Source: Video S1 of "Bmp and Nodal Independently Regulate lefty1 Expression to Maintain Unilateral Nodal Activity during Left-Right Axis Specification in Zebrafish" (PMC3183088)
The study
The authors ran a forward genetic screen in zebrafish for mutants with altered left-right placement of the heart and other organs, and analyse one of them, linkspoot (lin). In zebrafish, left-right specification depends on Kupffer's vesicle (KV), a ciliated organ at the posterior end of the embryo whose cilia are known to drive a directional fluid flow.

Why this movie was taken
Laterality defects can arise from faulty formation or function of the KV, so the authors filmed KV cilia in wild-type and lin mutant embryos. This movie is the wild-type embryo, at the 8-somite stage, with no treatment mentioned; the companion movies show lin mutants. It is a single greyscale panel of the KV that looks like transmitted light, with no fluorescent marker evident. It is described as high-speed imaging; 250 frames, 616 by 400 pixels. Frame rate, scale and embryo orientation are not given, and no clock or scale bar is visible in the frames supplied.

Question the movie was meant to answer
What do the cilia in the KV of a wild-type embryo do over time?

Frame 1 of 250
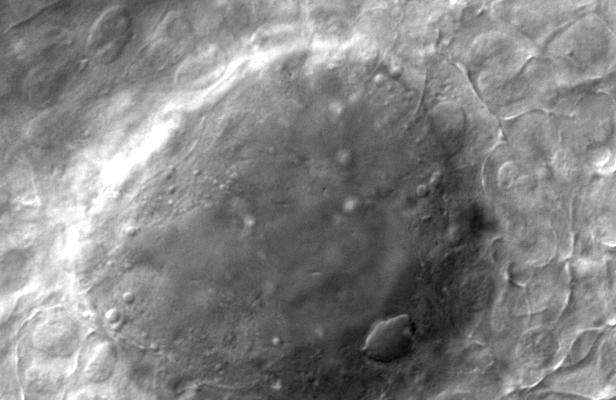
The Kupffer's vesicle of this wild-type embryo is already an inflated, fluid-filled organ: a smooth, rounded lumen, enclosed by an epithelial lining, sits among tail-region cells whose borders and some nuclei stand out by refractive contrast. From other work, the lining descends from dorsal forerunner cells, which polarise, pump fluid into a shared lumen and mostly extend one motile cilium each from the apical surface. Dynein motors slide the axonemal microtubules so that each cilium rotates. Because the cilia are tilted and more crowded anteriorly and dorsally, their combined beating drives a circulating flow that is stronger leftward across the anterior side. Cells around the vesicle respond by lowering the Nodal antagonist dand5, more on the left, which allows southpaw to switch on in the left lateral plate mesoderm and later place the heart and gut.

At 8 somites this flow should be active. The movie tests whether the cilia beat, the baseline for judging *lin* mutants. Small granules, probably cytoplasmic, lie along the lining, and a lobed body of uncertain identity sits near one edge of the lumen. A few short streaks across the lumen may be cilia, but one still frame cannot show beating or flow, nor can I assign left and right.

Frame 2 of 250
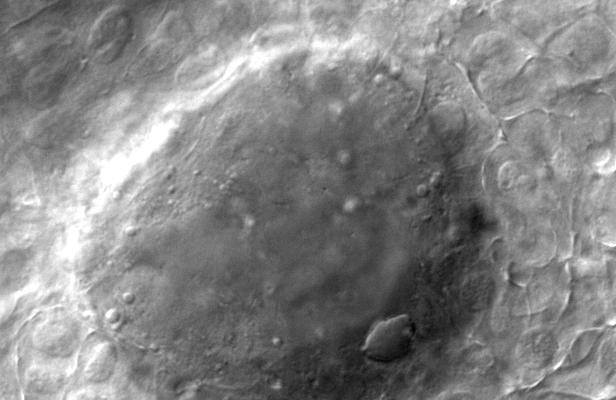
The vesicle's finest structures change within a single frame interval while its epithelium stays put, which is what beating cilia would produce, though two frames cannot prove it. A short streak in the lower-central lumen has gone, another nearby has faded, and faint hair-like lines beside the lining opposite the brightest wall are now easier to see. Probably these are cilia whose dynein-driven rotation swings them through or out of the thin focal plane. A drifting particle, or flicker in low-contrast detail, could look the same.

The granules and lobed body hold position, so the granules are more likely held in or on the lining cells than carried by fluid, and they do not report flow. One granule along the bright wall sharpens without clearly moving; the granules as a group stay equally sharp, so a cilium passing across it is likelier than a change in focus. The curved lines near that wall persist almost unchanged and look more like cell borders or folds than beating cilia. Beat frequency and rotation direction remain unknown.

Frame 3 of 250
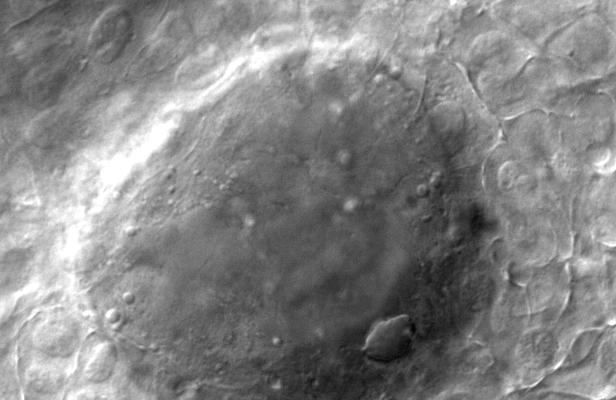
Fine structures keep turning over inside the vesicle while the epithelium holds still, so this interval adds support for beating cilia. A thin, short line appears beside the blurred granules toward the middle of the vesicle, where the previous frame showed none, and a small dark spot nearby disappears. Probably each is part of a cilium whose rotation carries it through the focal plane, seen side-on as a line or nearly end-on as a spot; a particle in the fluid could also explain the spot.

The granules keep their places, even those apparently far from the rim, which fits cells of the vesicle's roof or floor seen face-on. I would therefore refine the earlier description: part of what looked like open lumen is probably lining, and cilia seen there would be anchored above or below the focal plane. No single cilium can yet be followed through a stroke, so frequency, direction and flow remain unresolved.

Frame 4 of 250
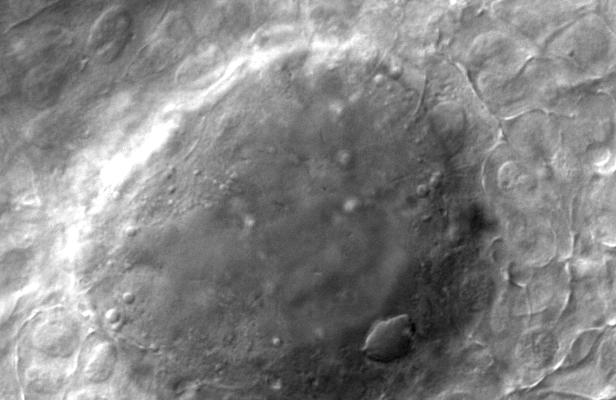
A probable cilium can now be followed between frames, and it appears to swing rather than simply blink in and out of focus. The short line near the blurred granules is still there, but its tilt has changed: one end stays almost fixed while the other has shifted sideways, and the line looks slightly bent. That fits a cilium anchored at its basal body, with dynein-driven sliding of its microtubules sweeping the shaft around, and it fits a freely drifting particle less well. Two positions cannot separate rotation from a back-and-forth stroke or give its direction, and two different cilia crossing the same spot remain possible.

Elsewhere a dark spot appears between the granules, and a short oblique line farther into the vesicle disappears, probably other cilia passing through the focal plane at different phases. The granules and lining cells hold still, so the whole tissue is not moving. Flow is still unseen.

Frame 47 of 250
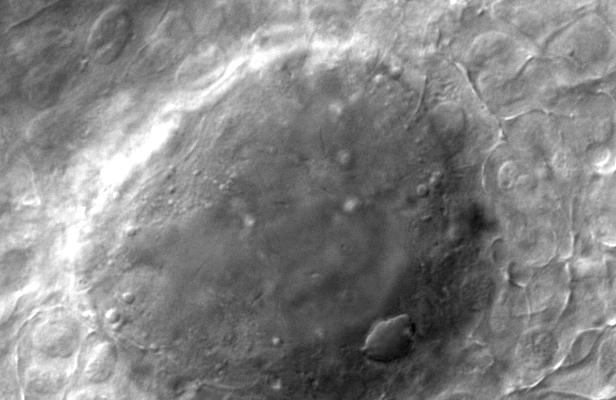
The vesicle's cilia are beating at fixed sites, and a small particle is drifting past them, probably carried by the fluid they stir. The thin upright line beside the blurred granules and the short streak on the lobed-body side of the vesicle's centre lie close to where they lay 43 frames ago, and each fades and returns about every three frames. Other short lines and a dark spot come and go on their own schedules, so neighbouring cilia are not locked in phase, though so few frames per beat could disguise the true period.

The particle behaves quite differently. It moves steadily from beside the central granules toward the lobed-body side, covering about 4% of the vesicle's width in 43 frames. That contrast supports anchored cilia for the recurring streaks. Transport inside a lining cell remains possible for the particle, and with no clock or scale its speed is unknown.

Most granules and the lobed body keep their places over many beats, so they are probably attached to the lining or embedded in it. The vesicle's outline is unchanged, as expected if lumen remodelling is much slower than beating. Left, right and rotation direction remain unshown.

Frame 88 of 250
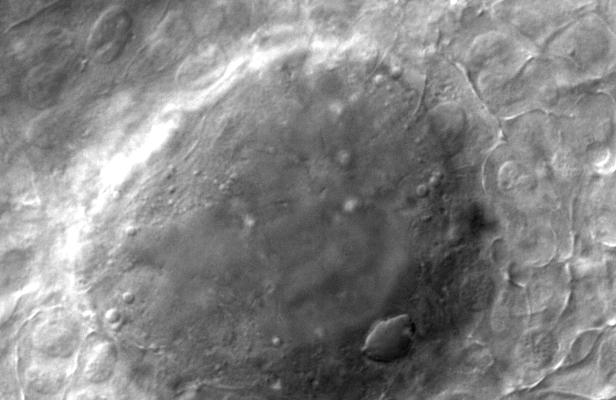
The vesicle's cilia keep beating, each at its own rate. Over about the first third of the recording, most ciliary sites repeat every 2.4 to 3.5 frames, while tissue outside the vesicle shows no such rhythm. The thin upright line beside the blurred granules drops out and returns with the opposite tilt between successive frames, as an anchored cilium sweeping through the focal plane would. Sampling this sparse could still hide a faster true beat. The streak on the lobed-body side of the centre flashes in frame 86, so that cilium is beating too.

A short horizontal line near the central granules stays visible in every frame but rocks slightly and irregularly, pivoting rather than staying fixed. It is probably a cilium lying in the focal plane, either beating weakly or being moved passively by the fluid.

The small particle continues toward the lobed-body side, by about 3% of the vesicle's width in 41 frames, which probably reports a slow local flow. The lining, most granules and the bulk of the lobed body have not shifted, so sustained beating need not visibly deform the epithelium. Left and right cannot be assigned.

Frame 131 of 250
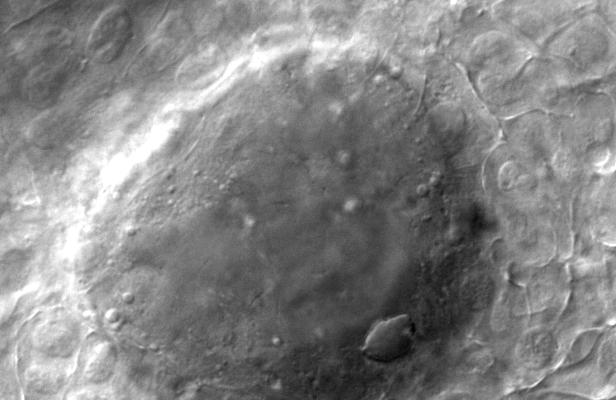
The vesicle's cilia are still beating from fixed sites, with no sign of slowing or of remodelling in the surrounding epithelium. A short oblique streak between the centre and the rim is sharp, vanishes for two frames, then returns in the same place and at a similar tilt. A cilium held by its basal body and sweeping repeatedly through the focal plane would do this. Its cycle of about three frames is steady, though sampling this sparse could hide a faster beat.

The streak on the lobed-body side of the centre and the upright line beside the blurred granules appear in different frames, again showing that these neighbours are out of phase. The horizontal line near the central granules persists but keeps rocking irregularly, which fits a weakly beating or passively moved cilium better than a fixed part of a cell.

The small particle turns across the vesicle and reaches the edge of the area swept by the cilium on the lobed-body side, having gone about 5% of the vesicle's width in 43 frames. A particle that travels while the streaks stay at their sites probably shows fluid moving past anchored cilia. One particle cannot give the overall flow pattern or its left-right direction.

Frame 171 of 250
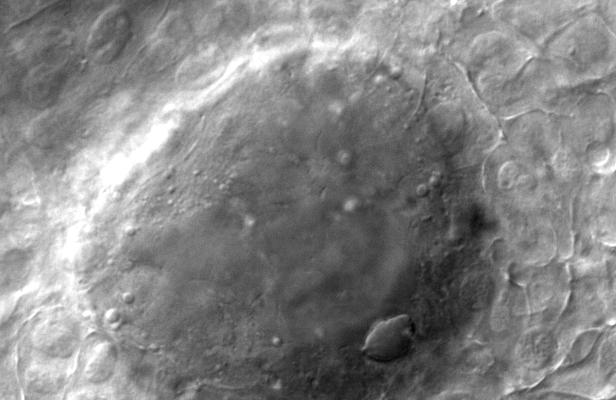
A cilium near the centre of the vesicle shows a clear repeating swing. Beside the two blurred granules, a short, steep streak flattens in the next frame, shrinks to a spot in the one after, then returns at nearly its first tilt. A shaft anchored at its basal body and driven round by dynein would pass through such a sequence. The upright line nearby disappears and returns over about three frames, at a slightly different average rate, so the two cilia slip in phase rather than keep step. The oblique streak between the centre and the rim is also sharp at the start and end of this sequence. A faster beat could still be aliased, and so few positions per cycle cannot give the direction of rotation.

The small particle has been caught in the sweep of the cilium on the lobed-body side. Since about frame 135 its smooth drift has become a looping path, shifting back and forth by several per cent of the vesicle's width within a few frames and passing in and out of focus. Probably the cilium is stirring the fluid and tossing the particle, which places the particle in the lumen rather than inside a cell.

The horizontal line near the central granules still rocks irregularly. The lining, most granules and the bulk of the lobed body are unchanged.

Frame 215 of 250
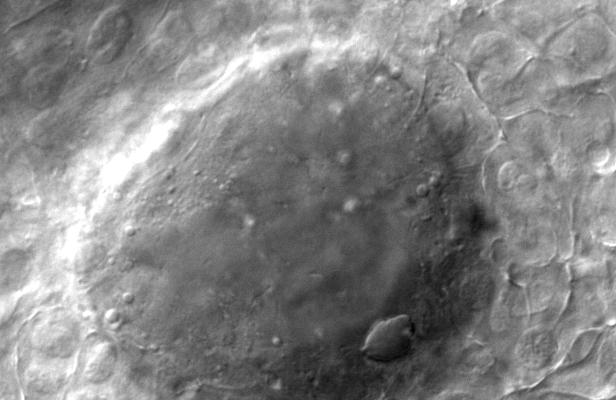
The cilia of the vesicle are still beating, and the small particle has escaped the cilium that was tossing it. The streak on the lobed-body side of the centre is distinct, vanishes for two frames, then returns at the same site and with a similar tilt. It lay near this place in the earliest frames too, which fits one cilium anchored to a lining cell. The rhythm is not a pulse in image sharpness, because the fixed granules as a group stay equally crisp while each ciliary site keeps its own period. A granule that sharpens along with a streak may simply have a cilium beating across it.

After about frame 180 the particle resumes a smooth drift away from that cilium, on the side opposite the one from which it arrived. It ends this interval about 6% of the vesicle's width from its last position, and about 18% from where it began. That net transport past a cilium that stays put is the best sign in this movie that fluid is moving, although its left-right direction cannot be read without the embryo's orientation.

The lining, most granules and the bulk of the lobed body hold their places, as expected if beating occurs far faster than lumen growth or cell rearrangement.

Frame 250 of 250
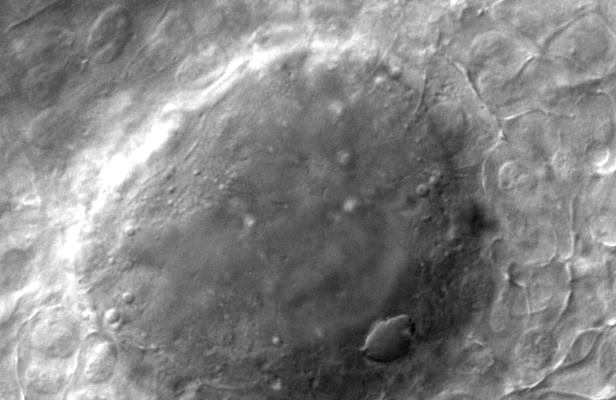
The vesicle's cilia are still beating from fixed sites as the recording ends, at nearly the same individual rates as at the start. The streak on the lobed-body side of the centre and a dark spot near the central granules show briefly in one frame, while the upright line beside the blurred granules becomes distinct in the next and then fades. Separate anchored cilia, driven by dynein and sweeping through focus at different phases, explain this best.

The small particle has almost stopped, moving only about 1% of the vesicle's width in these 35 frames. It may have entered slow fluid or touched the lining, since the cilia have not stopped.

Most granules, the lining and the lobed body end where they began, but the pointed tip of the lobed body flickers rhythmically, about every three frames, while the rest of the body is still. Probably a cilium beats beside it or on it. For the wild-type baseline, the movie supports persistent ciliary beating from fixed bases and probably some fluid transport. It does not establish rotation direction or leftward flow, which would need finer time sampling, a known orientation and many particles moving freely in the lumen.

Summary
The Kupffer's vesicle stays inflated and structurally stable while cilia inside it beat at fixed sites from the first frame to the last. From other work, dynein slides the axonemal microtubules so that each cilium rotates, and the cilia together drive a leftward-biased flow that lowers dand5, more on the left, and so allows left-sided Nodal signalling.

About 18 sites across the vesicle repeat with periods of 2.4 to 3.5 frames, and tissue outside the vesicle shows no such rhythm. Averaged over many beats, several sites trace a fan or cone that pivots about one end, as a rotating cilium would. Rates at the best-resolved sites change little through the movie.

A small particle drifts while the cilia stay put. It travels smoothly from beside the central granules toward the lobed-body side, is tossed in loops by a beating cilium around frames 135–180, drifts on beyond it, and almost stops after about frame 215. It is probably carried in the lumen fluid, and it ends about 17% of the vesicle's width from its start.

The lining, most granules and the bulk of the lobed body hold nearly still. The kymograph crosses a granule at the vesicle wall that creeps slightly while the tissue around it does not, so it records neither beating nor tissue shaking. With no clock, times are frame numbers only.

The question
The movie answers the question well for beating: cilia in this wild-type vesicle beat repeatedly and persistently from fixed bases, each at its own rate. The best evidence is the sharp rhythm at each site, the change in tilt between frames 3 and 4, and the central swing around frame 171. The drifting particle adds probable evidence that fluid moves.

Beat frequency in hertz, rotation direction and leftward flow are not established. Published wild-type values of about 30 Hz (PMC9816872) to 40 Hz at 7–8 somites (PMC5608511) would fit if the camera ran near 100 frames per second, but that rate is a guess and a faster beat could be aliased. The fraction of motile cilia is unknown, because only cilia near the focal plane are seen. One embryo is a baseline, and cilia also beat rhythmically in the companion *lin* recordings, so the presence of beating alone does not separate wild type from mutant here.

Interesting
1. Neighbouring cilia do not keep a common rhythm. Their rates differ by up to about 1.4-fold as sampled, and some pairs slip past each other by many cycles, so no vesicle-wide hydrodynamic entrainment is evident. Confidence is high for the lack of a shared rhythm and low for absolute rates, because of aliasing. Faster imaging would settle the frequencies.

2. A short line near the central granules rocks slightly and irregularly throughout, unlike its regularly beating neighbours. It may be a poorly motile or immotile cilium moved by the fluid; reported immotile fractions at this stage range from about 2% (PMC5544429) to 16% (PMC5608511). Confidence is moderate that it moves and low about why. Live imaging with a ciliary marker would identify it.

3. The particle's looping path near one cilium suggests that a single cilium stirs fluid locally and also lets material pass. Confidence is moderate, since it is one particle in one focal plane. Injected beads tracked in three dimensions would test it.

4. A lobed body near the lumen edge keeps its shape, but its pointed tip flickers about every three frames, so a cilium probably beats beside or on it. It could be a cell protrusion, an extruding cell or attached debris. Confidence in its identity is low. Membrane and death markers would identify it.

